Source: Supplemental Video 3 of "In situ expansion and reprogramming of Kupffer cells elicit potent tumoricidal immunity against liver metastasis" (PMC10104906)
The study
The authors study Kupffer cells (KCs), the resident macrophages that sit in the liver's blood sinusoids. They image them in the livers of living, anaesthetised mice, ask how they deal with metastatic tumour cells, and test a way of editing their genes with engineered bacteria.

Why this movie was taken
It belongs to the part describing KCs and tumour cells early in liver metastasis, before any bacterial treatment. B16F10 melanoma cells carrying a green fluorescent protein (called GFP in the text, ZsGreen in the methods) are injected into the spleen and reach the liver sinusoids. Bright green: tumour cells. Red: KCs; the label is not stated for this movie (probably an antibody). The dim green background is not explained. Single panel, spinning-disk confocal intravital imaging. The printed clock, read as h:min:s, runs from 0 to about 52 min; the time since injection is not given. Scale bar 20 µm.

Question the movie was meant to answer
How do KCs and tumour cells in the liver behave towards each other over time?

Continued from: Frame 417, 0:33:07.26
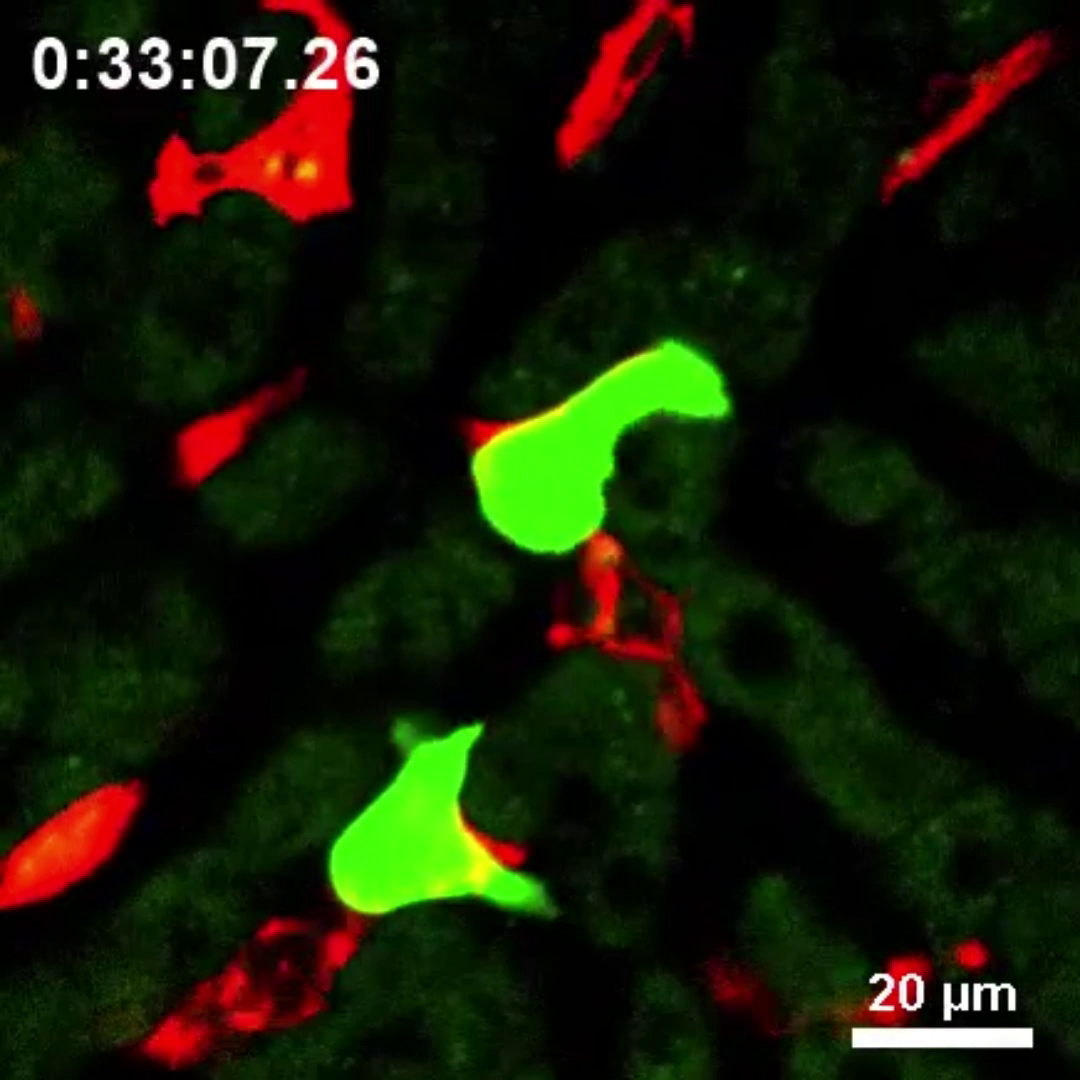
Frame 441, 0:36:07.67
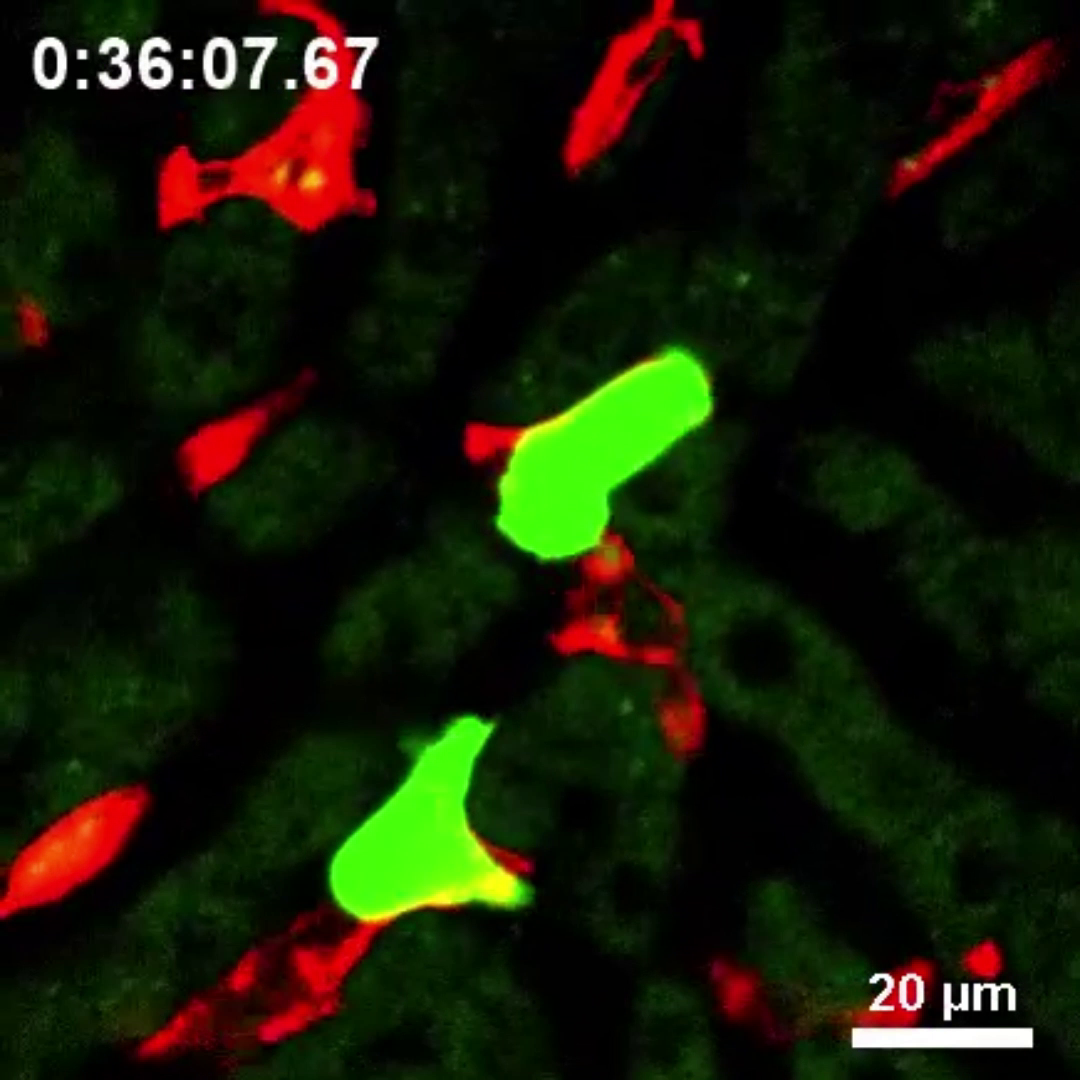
The elongated melanoma cell pulls in its rear, so its last swelling was followed by a small net shift toward the Kupffer-cell-held end. Between 33:07 and 34:37 its far end unhooks from around the hepatocyte and retracts by roughly 3-4 µm, while its narrow middle refills and its visible area stays the same. The swollen end draws back about 2 µm from the flanking macrophage by 36:07 but keeps its ground toward the Kupffer cell just beyond. Cortical contraction at the rear, driving cytoplasm forward in a confined cell, would explain this; blood flow pushing the cell could help.

The Kupffer cell just beyond keeps mixed signal in its rounded tip and in a second spot deeper in its meshwork. At 35:22 tip and tumour cell part by about 1 µm and the spot stays with the macrophage, so it is not merely overlap at the contact; ingested material or lysosomes remain possible, and no transfer is visible. Contact is restored by 36:07.

The lower melanoma cell's spike broadens to a blunt end and its basal projection shortens by 2-3 µm. The Kupffer cell beneath stretches out, and TIM4 now traces more of the tumour cell's underside, suggesting wider contact. Much of the cell's surface remains free, so this is not engulfment.

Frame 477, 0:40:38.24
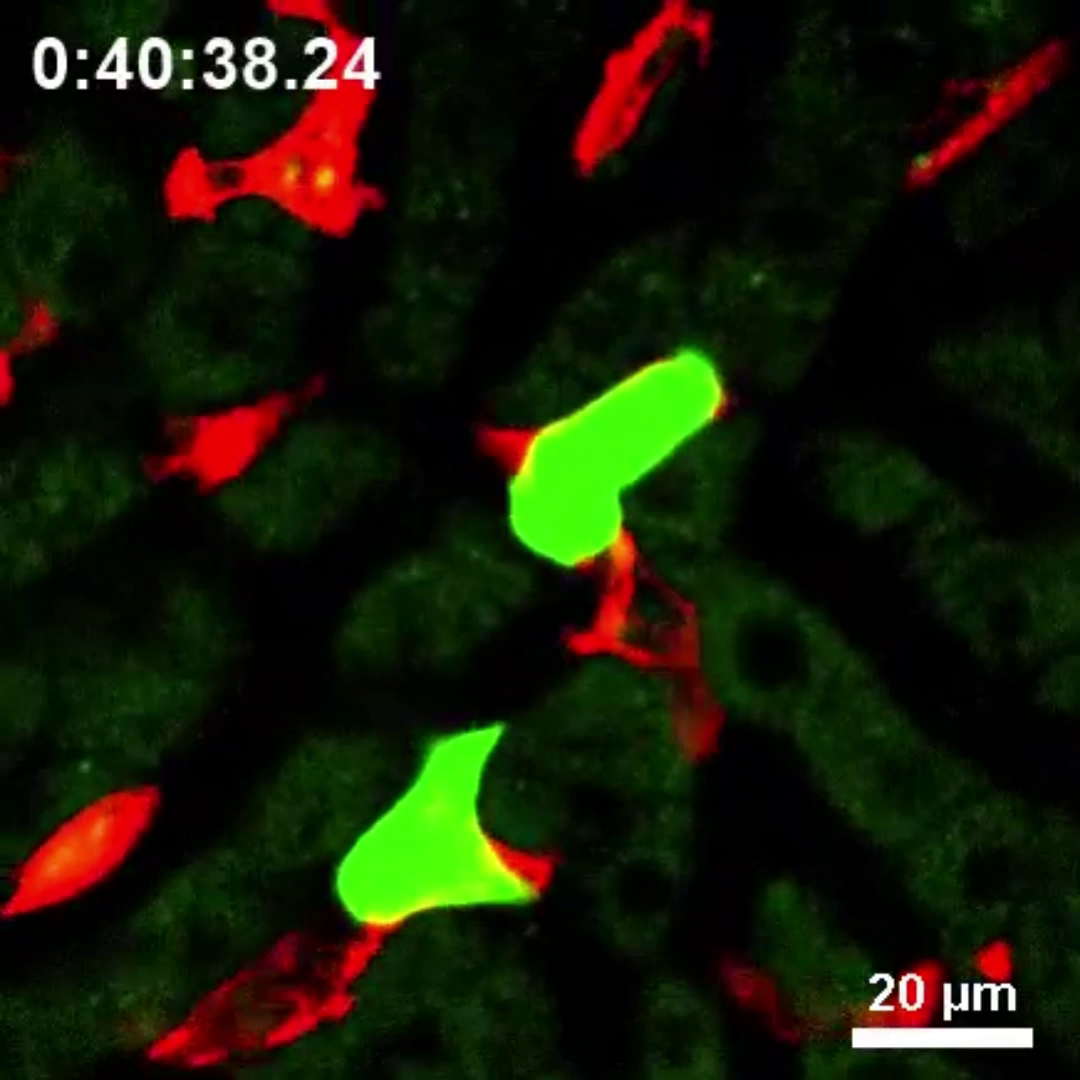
The Kupffer cells adjust their grip while both melanoma cells stay lodged and whole. The Kupffer cell just beyond the elongated cell rebuilds its lacy contact: a second strand appears beside its rounded tip by 36:52, the two run in parallel at 37:37, and by 38:22-39:07 they form one thick arm that later thins but keeps touching the tumour cell. Actin-driven membrane remodelling probably underlies this. A tumour bleb about 2 µm wide meets the arm at 38:22-39:07 and has withdrawn by 39:53, with no fragment visibly left behind. Mixed signal spreads into the arm, still not proof of uptake.

At the lower melanoma cell, TIM4 beside the basal projection grows from a sliver to a wedge, while the overlap shrinks to a rim. The macrophage has probably shifted alongside rather than around the projection. The tumour cell loses its second spike and smooths its neck to one point. TIM4 also appears at the elongated cell's retracted far tip, so the flanking Kupffer cell may reach its full length, but its opposite flank stays uncovered.

A Kupffer cell without tumour contact, compact for most of the last half hour, also stirs: it pushes out a short ragged foot at 38:22 and is fraying into two prongs by 40:38.

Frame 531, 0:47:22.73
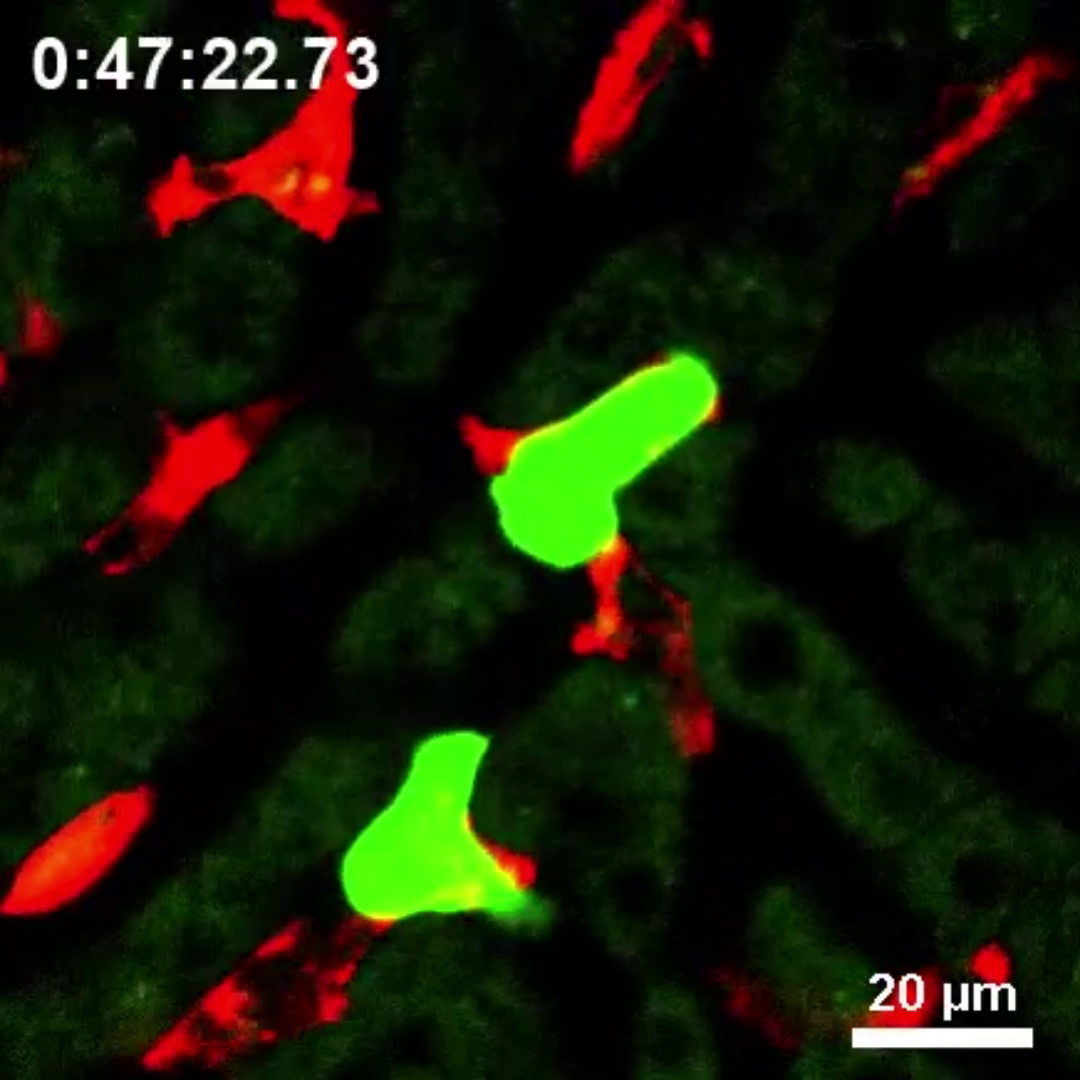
A Kupffer cell with no tumour contact is now the most active: it surveys the sinusoid, which suggests that remodelling here need not be triggered by melanoma. At 41:23-42:08 its two prongs close around a small dark hollow on one side and fill in by 42:53. From 43:38 it sends a second forked, hollow process in another direction, roughly 10 µm along the channel and away from the elongated tumour cell. Its body follows by a few micrometres while its opposite tail fades. Actin-driven extension fits, and in other mouse livers Kupffer cells constantly scan with such protrusions (PMC7527534, PMC9525399).

The elongated cell keeps blebbing: a bulge beside the flanking macrophage at 41:23 and a point toward the Kupffer cell beyond at 43:38 both withdraw, and another bulge is present at 47:22. The macrophage beyond keeps its arm attached, but a strand closing its meshwork disappears, so the hollow was probably not a sealed vacuole.

The lower cell's spike blunts. From about 42 minutes mixed signal speckles its basal projection. At 44:23 a hazy notch about 3 µm wide opens in the tumour edge beside the Kupffer cell and the projection's tip dims; the notch has refilled by 45:08, though the tip stays diffuse. This is the moment that most resembles a bite, but shifting overlap plus loss of focus explains it as well, and no separated fragment is visible.

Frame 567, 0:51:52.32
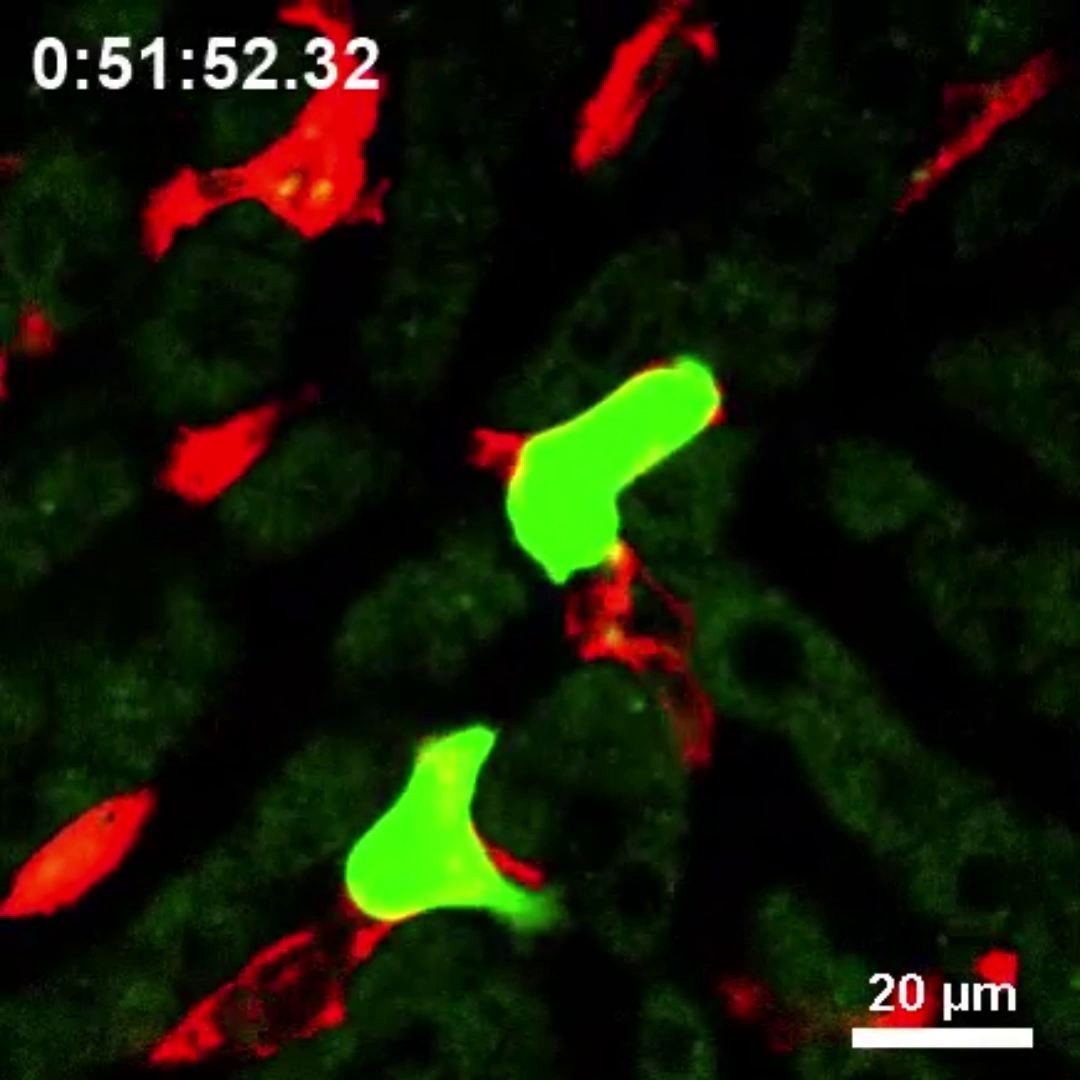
The Kupffer cell with no tumour contact takes back its process, so its excursion was reversible probing of the sinusoid, not relocation. The fork fills in and shortens from about 48:52, and by 51:07 the cell has pulled back roughly 10 µm into a compact body. Small dark holes about 1 µm wide inside it at 49:36-51:07 are probably vacuoles; no tumour signal accompanies them.

The elongated melanoma cell withdraws its bulge from the flanking macrophage and pushes out a new small point at its end. The macrophage beyond keeps its arm on the tumour cell and rebuilds the strand across its meshwork.

The lower tumour cell pushes its faded basal projection out again: it is bright and about 3 µm longer by 48:52-49:36, then softens. A projection that regrows whole is poor evidence that its tip was bitten off. Mixed signal there fades as the neighbouring Kupffer cell marker thins to a strip, while it increases in the neck, where the spike sharpens again; moving overlap in depth explains both more simply than uptake. The Kupffer cell beneath keeps reshaping its dark hollows and keeps contact.

Over 52 minutes, these Kupffer cells hold and touch both tumour cells without visibly engulfing either; nibbling remains unproven.

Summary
Liver sinusoids trap melanoma cells brought by portal blood, and Kupffer cells (KCs, labelled for TIM4), anchored along those channels, inspect them. Five hours after inoculation, two melanoma cells are already lodged at 0:00, each touching at least one KC. Both remain bright and whole at 51:52, with areas in this plane of about 300 and 250 µm² that stay within a few per cent. They are lively prisoners: feet, knobs and spikes form and withdraw within minutes (for example 6:59-8:29 and 16:00-16:45), probably through cortical contraction and actin remodelling.

Most shape changes reverse, but the elongated cell makes a small net shift. After allowing for tissue drift, its KC-facing end advances roughly 3-4 µm and the body bends into an elbow; its far end retracts by a similar amount, mostly in one step at 33:07-34:37. The KC beyond, about 1.5 µm away at 0:00, is touched only briefly at 4:44, 6:59-7:44, 17:29 and 20:29. From 27:13 the contact is nearly continuous, and the KC keeps an arm there at 40:38 and 51:52.

KCs stay at their posts but reshape. One without tumour contact extends and withdraws forked processes between about 40 and 51 minutes.

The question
The movie answers partly. KCs and melanoma cells maintain close, changing contact: the flanking macrophage stays attached throughout, apart from a brief partial parting at 27:13-27:59, and the KC beyond goes from brief touches to a held contact. In that case the tumour cell's end closed the gap; the macrophage moved little beyond tissue drift. No KC engulfs either tumour cell or leaves its post to gather around one. The authors caption this movie as showing tumour cells arrested and ripped off by KCs. Arrest is clear, but I cannot point to a piece leaving a tumour cell and entering a KC. The nearest candidate is the hazy notch and dimmed projection tip of the lower cell at 44:23; the notch refills by 45:08 and the projection regrows by 49:36. Mixed signal at contacts can come from overlap or lysosomes. Two tumour cells in one plane prevent a general conclusion about containment or killing.

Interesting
The elongated melanoma cell's net shift into a bend beside KCs could be slow confined migration, pushing by blood flow, or pulling by the KC's arm. Lasting contact begins before the rear retracts, so pulling is possible, but order is not cause. I am fairly sure of the shift and unsure of its cause. Drift-corrected volume imaging with labelled plasma, with and without KC depletion or a myosin inhibitor, would test these.

A faint body in the tumour channel moves back and forth between KCs in the first nine minutes at some 8-13 µm per minute, stretching to 20 µm and rounding to about 4 µm, and a similar one visits a distant KC at 18:15. It begins at a KC away from the tumour cells, so a crawling leukocyte fits at least as well as a tumour fragment. In other mouse livers, KCs ripped pieces from crawling, antibody-coated iNKT cells but not from arrested ones (PMC5585239), so the motion of a target may matter. A leukocyte label and spectral imaging would identify the body.

A distant KC without visible tumour contact carries a pair of mixed-signal spots, and the KC beyond the elongated cell has one before they first touch in the movie. They could be autofluorescent lysosomes or tumour debris from the preceding five hours. Spectral imaging, tumour-free control mice and a lysosome dye would distinguish these.

KC remodelling occurs with and without tumour contact, which suggests baseline surveillance; KCs in other mouse livers scan in this way (PMC7527534, PMC9525399). I am moderately confident from so few cells. Measuring KC shape change in tumour-free livers and at increasing distances from tumour cells would test whether tumour contact adds to it.

